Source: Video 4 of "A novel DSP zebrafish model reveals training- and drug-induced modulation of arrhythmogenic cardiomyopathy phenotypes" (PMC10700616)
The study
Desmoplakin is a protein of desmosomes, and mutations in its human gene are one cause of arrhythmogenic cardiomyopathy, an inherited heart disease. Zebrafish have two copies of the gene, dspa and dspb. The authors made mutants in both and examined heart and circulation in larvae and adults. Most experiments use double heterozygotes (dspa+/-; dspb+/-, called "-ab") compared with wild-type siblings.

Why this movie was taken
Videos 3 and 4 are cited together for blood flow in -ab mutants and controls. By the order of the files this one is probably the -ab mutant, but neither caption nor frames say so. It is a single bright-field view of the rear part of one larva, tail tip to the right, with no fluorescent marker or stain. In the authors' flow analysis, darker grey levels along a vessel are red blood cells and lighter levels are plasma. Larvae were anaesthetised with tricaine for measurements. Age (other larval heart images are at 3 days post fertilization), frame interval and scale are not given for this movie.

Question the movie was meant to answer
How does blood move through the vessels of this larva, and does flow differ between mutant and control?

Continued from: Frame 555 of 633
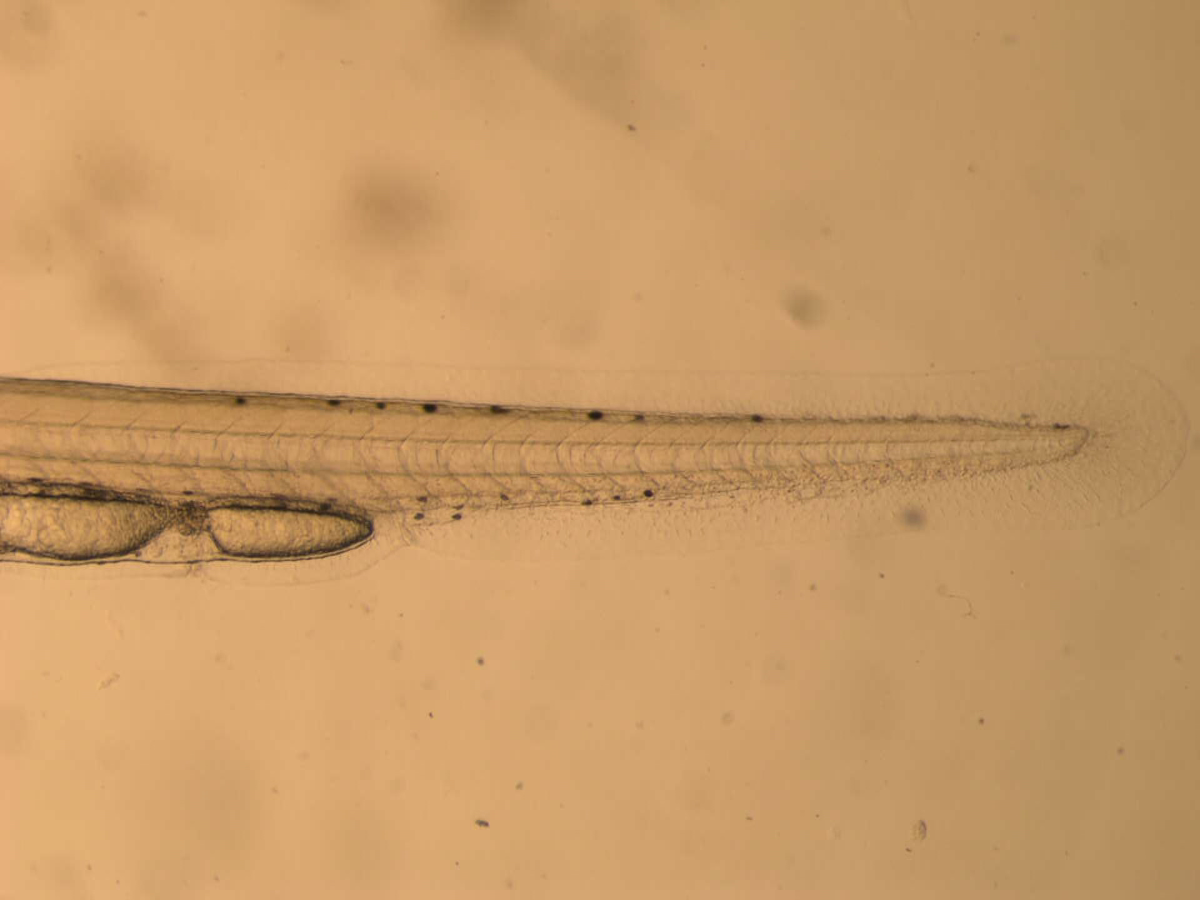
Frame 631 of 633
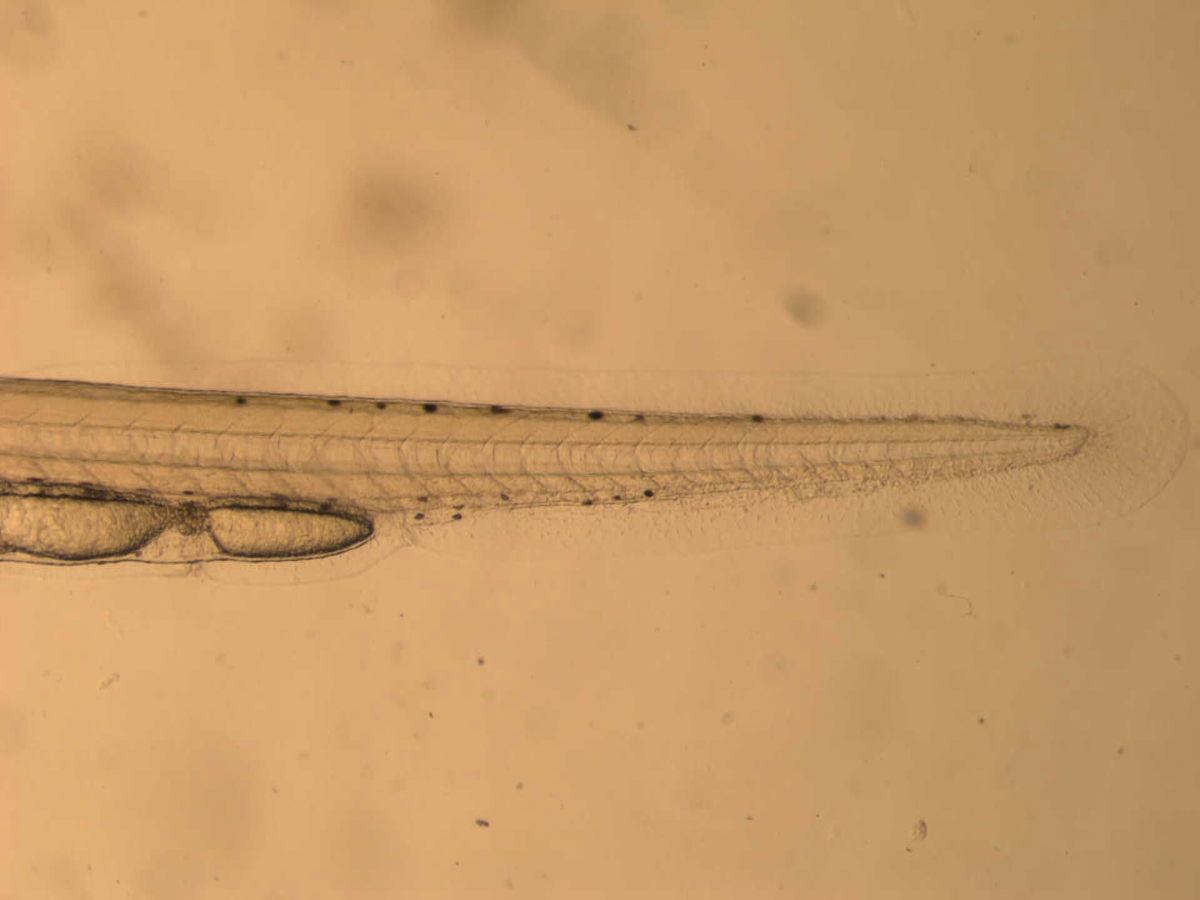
The larva's circulation is still running at the end: closely spaced red cells move tailward in the caudal artery in beat-sized steps and return headward through the caudal vein and its two-channel stretch, where the lower channel is again carrying cells. About 59 arterial pulses pass over the whole movie, spaced about 10.7 frames apart, and none is clearly missing. Arterial cells slow between pulses without reversing, and the vein carries a smoother return. No red cell is seen in the intersegmental vessels at any point.

The heart is thus beating regularly enough to drive a complete loop through the tail, with slow, stepwise and unevenly cell-filled flow. The grain and darkness gained by the distal vessels since the start is red cells that arrived by artery and returned by vein, not swelling of the tissue. Linking slow flow or missing side-branch traffic to desmoplakin dosage would need matched control larvae, since one fish of unconfirmed genotype cannot separate a weakened heart from individual variation, vessel development or tricaine.

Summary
The heart, outside this view, drives a complete, pulsatile circulation through the tail. From the first frames red cells move tailward in the caudal artery beneath the notochord, turn about two myotomes short of the tail tip, and return headward through the caudal vein plexus and posterior cardinal vein. Arterial cells advance in surges about 10.7 frames apart, roughly 59 in all, slowing between beats without reversing; venous return is slower and smoother. Arterial cells average about one myotome per 25 frames, a little slower at the start. Blood is unevenly mixed. The tail artery begins plasma-rich, then a train of packed red cells passes the yolk end around frame 50, reaches the turn around frame 370, and fills the distal and then the middle caudal vein by frame 555, while the vein near the yolk thins. Where the vein splits into two channels, the lower one nearly stalls from about frame 350 to 490 and then resumes. No red cell enters the intersegmental vessels. The trunk muscle stays relaxed, as expected under tricaine, and the yolk extension and fin fold keep their form.

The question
Blood moves forward, with a regular pulse and no missed beat or to-and-fro flow that can be established; one near-halt around frames 149 to 157 may be exaggerated by repeated images. The file gives no frame interval, so absolute speed and rate stay unknown; at 30 frames per second the beat would be about 2.8 per second, ordinary for a larva. In the companion larva of Video 3, filmed in a similar way, red cells are much denser, run through nearly all intersegmental vessels, and move roughly three times faster in the tail, if both files share a frame interval (myotome spacing suggests a similar scale). That difference fits reduced cardiac output here. However, neither flow movie names its genotype. The heart movies of the same paper are ordered wild type first and mutant second, which makes Video 3 the probable control, but one larva of each kind cannot show an effect of desmoplakin dosage.

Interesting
First, red cells are missing from the intersegmental vessels, although single cells are easily followed in the artery below. I am confident about the absence of moving cells, but not the cause: plasma-only flow, low pressure, few red cells or unopened vessels. Imaging gata1-labelled cells and kdrl-labelled vessels, with injected tracer dye, in genotyped siblings would separate these.

Second, red cells travel as a dense train behind plasma-rich blood, which explains the coarser grain of the late tail; tissue sharpness stays constant, so a focus shift is unlikely. Cells may have been held up upstream and released, or there may simply be few of them. In other zebrafish embryos with reduced red-cell number, cardiac output and caudal artery flow were maintained [PMC10721208], so few cells alone would not be expected to slow flow. Measuring red-cell number and ventricular stroke volume in the same larvae would test this.

Third, the yolk extension is pinched into two parts around granular tissue throughout, whereas that of the Video 3 larva tapers without a break. The pinch is clear and stable, but its cause is uncertain: uneven resorption, individual variation or a yolk-layer defect. Scoring genotyped siblings daily would show whether it tracks with genotype.

